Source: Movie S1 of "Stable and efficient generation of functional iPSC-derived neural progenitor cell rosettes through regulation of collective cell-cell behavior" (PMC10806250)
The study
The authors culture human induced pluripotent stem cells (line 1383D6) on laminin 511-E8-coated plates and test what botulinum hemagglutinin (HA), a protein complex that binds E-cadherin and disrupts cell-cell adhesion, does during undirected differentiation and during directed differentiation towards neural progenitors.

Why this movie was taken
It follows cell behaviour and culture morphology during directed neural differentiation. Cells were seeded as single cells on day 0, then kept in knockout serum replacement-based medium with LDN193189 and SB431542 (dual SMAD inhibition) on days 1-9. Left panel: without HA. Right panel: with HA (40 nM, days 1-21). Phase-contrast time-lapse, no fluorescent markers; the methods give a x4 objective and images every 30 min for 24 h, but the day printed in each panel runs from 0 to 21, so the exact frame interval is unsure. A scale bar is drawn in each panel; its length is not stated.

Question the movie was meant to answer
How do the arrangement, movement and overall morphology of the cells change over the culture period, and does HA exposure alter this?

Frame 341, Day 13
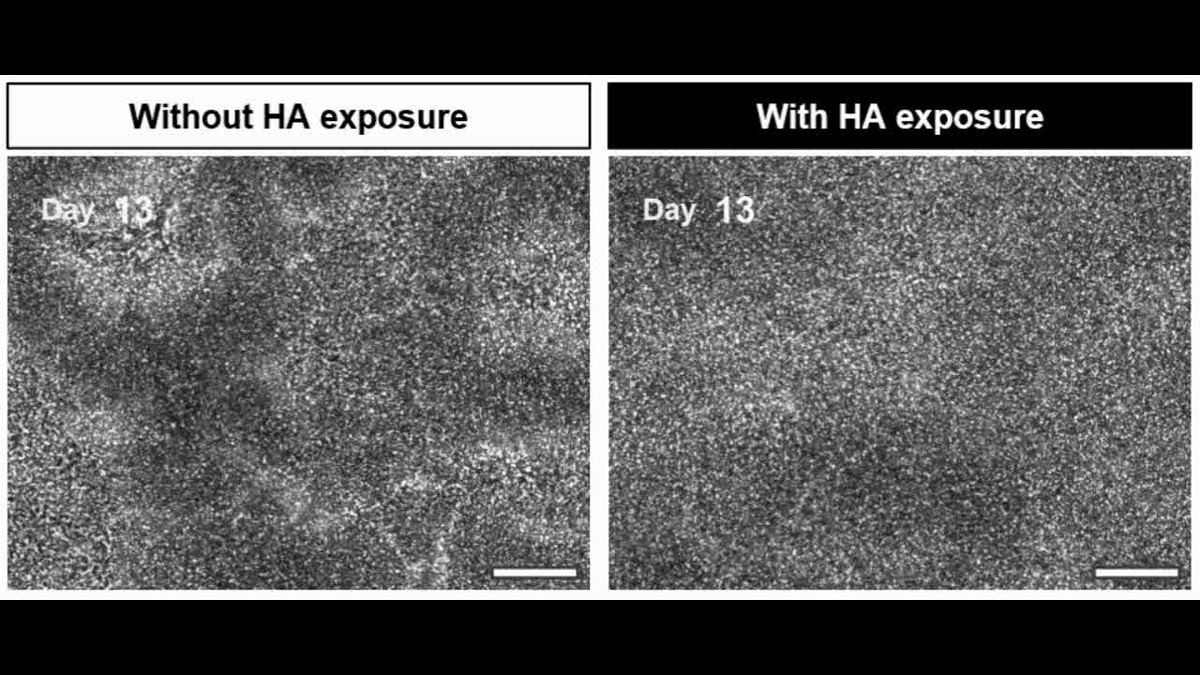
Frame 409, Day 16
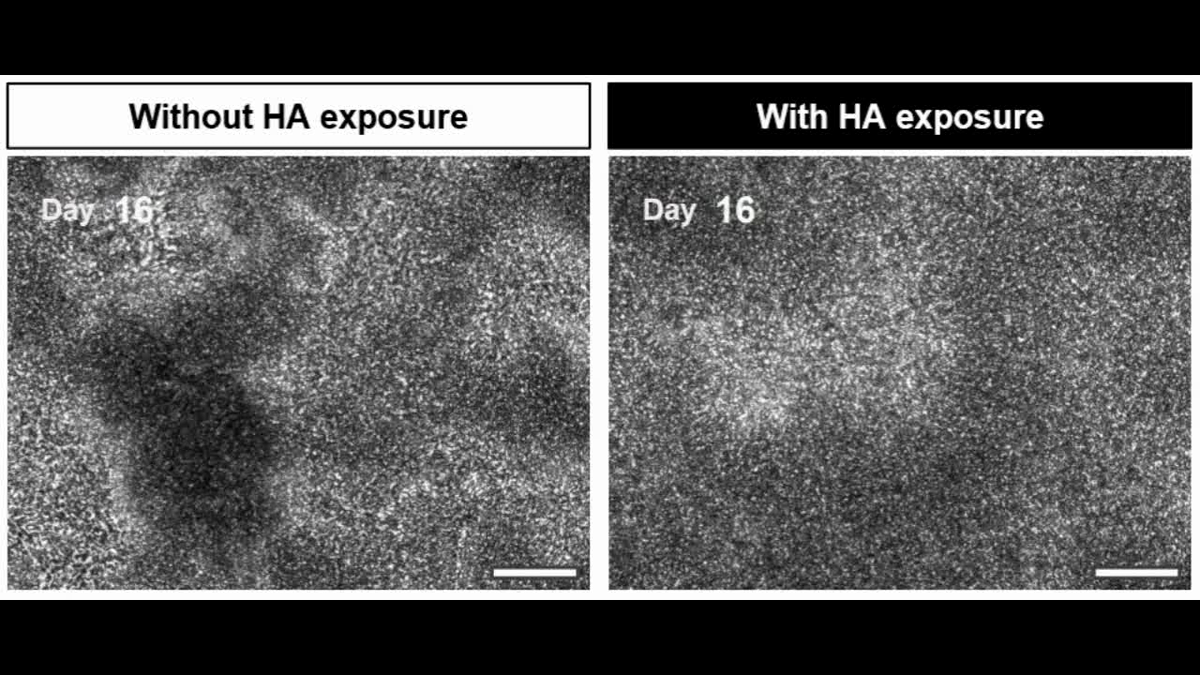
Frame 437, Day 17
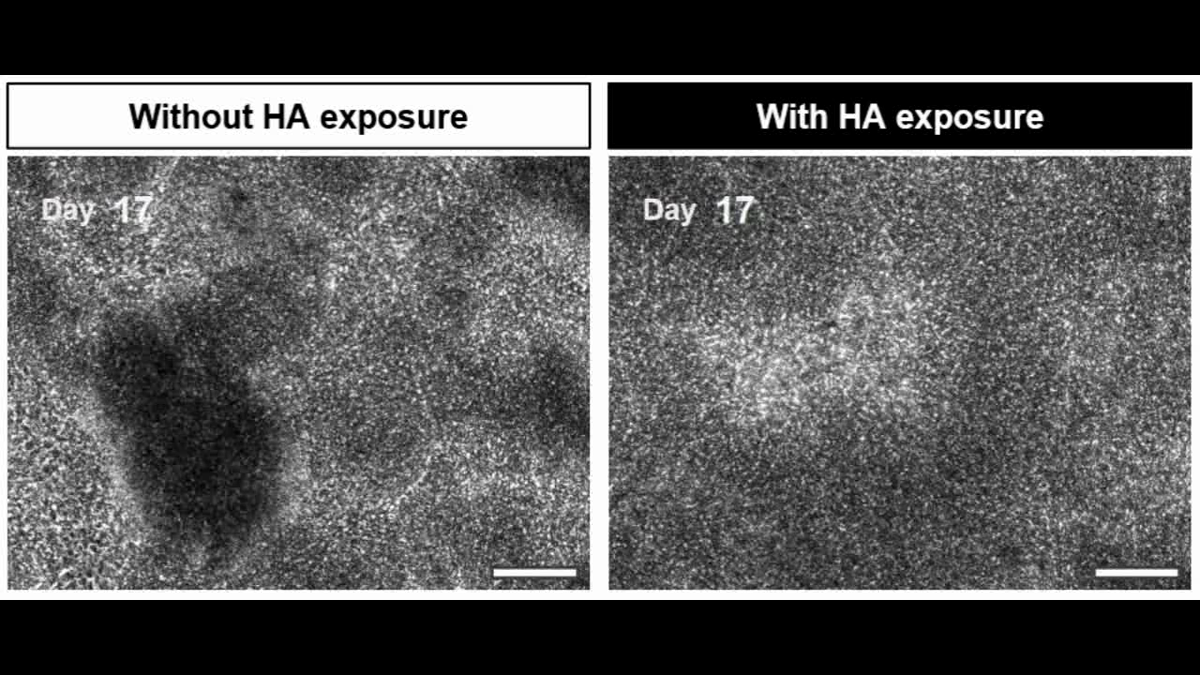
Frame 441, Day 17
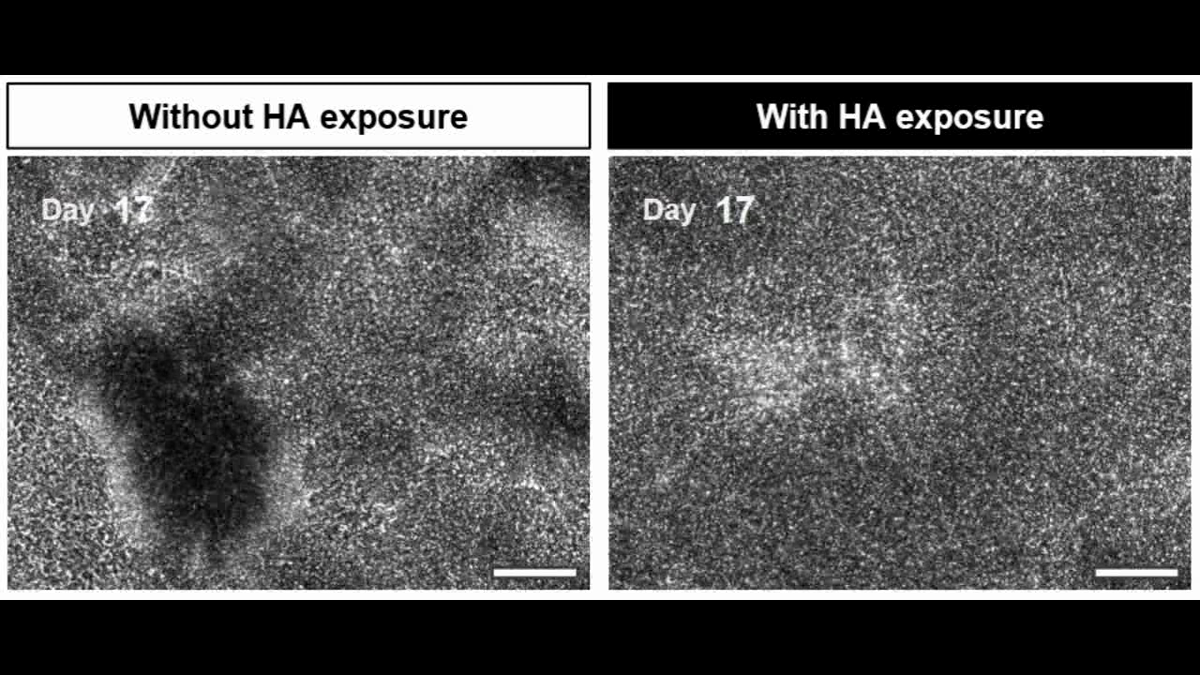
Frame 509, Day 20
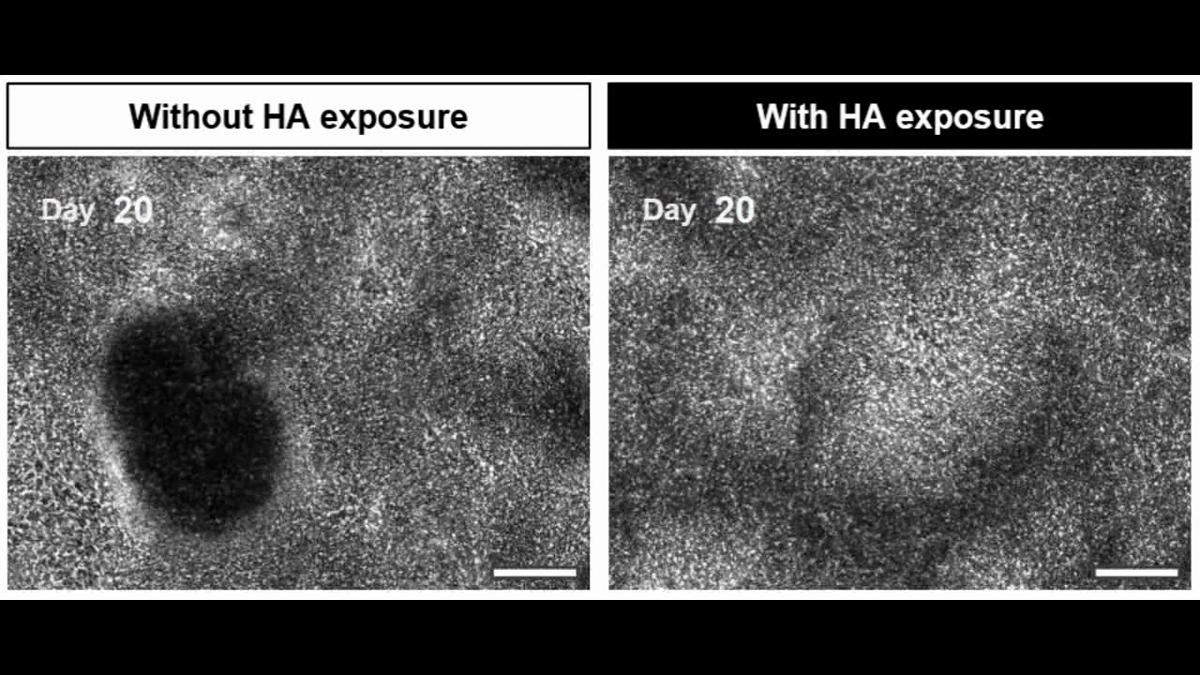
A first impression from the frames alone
HA tissue on day 20-21 resembles untreated tissue about a week earlier, so HA may delay condensation rather than block it. Frames: on days 12-14 the untreated sheet has soft dark bands between brighter domains. They converge on a node, and the two-lobed mass later darkens there. The HA sheet is nearly even at that time, but by days 20-21 it has a bright domain bordered by dark bands that meet near its lower edge, with further bright areas beyond. Background: HA binds E-cadherin; earlier work indicates it spares N-cadherin. Inference: once N-cadherin adhesion builds up, HA tissue may follow the same route (bands, node, condensation) later or with less tension, and the movie ends before the outcome. The similarity could be superficial, and there is one field per condition.

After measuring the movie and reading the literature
HA tissue forms bright domains, probably not delayed clumps
In one filmed field each, untreated neural tissue draws inward to a dark compact lump while tissue treated with the adhesion-blocking protein HA spreads out of a bright domain into dark walls, so its day-21 state does not match any single earlier untreated stage, although nobody filmed HA tissue long enough to rule out later clumping.

What cannot be settled comes first. There is one field per condition, no height map, and no HA culture kept on past day 21, so delay is disfavoured and not excluded.

Both sets of dark bands are real. Untreated bands meet at a node around days 12-14 and the mass darkens there. In HA, dark walls surround a bright domain from about day 19.5.

If HA ran a week late, one earlier untreated day should fit on every measure. Only 1 of 6 does so: the darkest level matches untreated day 14. Dark area matches days 13.8-15.2, contrast days 16.6-17.3, skewness only days before the bands, and bright level and bright area no day at all. This held for 4 of 4 smoothing scales. The brightness distribution leans bright in 4 of 4 quadrants with HA and dark in 4 of 4 without. The largest dark region becomes compact without HA and branched with HA in 8 of 8 settings, but untreated tissue was branched early too, so this alone cannot separate routes.

Movement separates them better. Untreated texture flows toward the future mass in 4 of 4 windows on days 10-13 and no longer does from day 16. HA texture flows away from its bright domain in 4 of 4 windows on days 17-20, at 2-6 px/day. My first flow measure missed the untreated inflow, and that earlier statement is withdrawn. Against my reading, HA outflow is absent around days 14-16 though the domain exists, HA dark areas converge on days 20-21, and flow into the HA wall junction is notable in 2 of 8 windows. That junction is cut by the field edge.

The source paper already shows the two outcomes: dark lumps without HA, bright domains with dark walls with HA, in one whole well each. It calls the latter large-lumen rosettes formed without aggregation. HA cells are not behind by markers: 85.0% against 28.1% PAX6+/SOX1+ over ten wells, and OTX2 is gone by day 14. One marker fits delay: N-cadherin is patchy by day 14 without HA, but only by day 21 with it. The text says most HA rosettes persist after HA is withdrawn, but I could read only the legend of that supplementary figure.

I put a different route at 75% and delay at 15%. The role of E- or N-cadherin and of tension is inferred and untested here. What is left as new is small: measured inflow without HA, measured outflow with HA, and the failed time match, in one field each.

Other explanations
1. Delayed condensation (the reader). For: darkest level gives the proposed 7-day lag; HA N-cadherin becomes patchy by day 21, control already by day 14; HA walls converge on days 20-21; HA junction inflow in 2 of 8 windows. Against: 5 of 6 measures disagree; late flow is outward from the domain and not reliably into the junction (2 of the last 3 windows slightly outward at R=150); HA rosettes reported stable after washout (text and legend only). The junction is cut by the field edge, so its inflow is poorly tested. About 15%.
2. Optics only (focus, thickness, display). For: phase contrast through multilayers, change at frames 437-444. Against: independent stills and whole wells show both morphologies. About 4%.
3. Same condensation but permanently weaker tension. For: HA breaks E-cadherin's link to actin (PMC5428320). Against: no force or myosin data; outward flow is not merely weak inflow. About 6%.

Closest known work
Nearest: PMC10806250 (source, opened): same movie and end states, read as compact aggregates with small rosettes vs large-lumen rosettes; it also cites basal migration with lumen growth. Left as new: only the measured inflow/outflow contrast, topology and failed time match, in one field each. PMC7593581 (opened by keyword): human NPC rosettes need basal spreading; ROCK inhibition gives more rosettes but smaller lumens; cut colonies over hours, no HA. PMC5428320 (opened by keyword): HA disrupts E-cadherin and actin in hiPSC colonies, recovering by 72 h; no neural condensation. PMC9958082 (opened by keyword): the passages found do not establish that HA spares N-cadherin. PMC4608579 (not opened): rosette live imaging. Seven searches found nothing on delayed condensation under HA.

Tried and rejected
Single-day matching of HA day 21 to control: fails in 4 of 4 smoothing scales. First brightness-divergence PIV as evidence that control has no converging flow: withdrawn, since the node-centred test shows inflow on days 10-13. HA branched end state as proof of a different route: rejected, as control was branched early too. Near-simultaneous onset as strong evidence: downgraded, because HA dark walls do come later. Supplementary Fig S1 image: not openable.

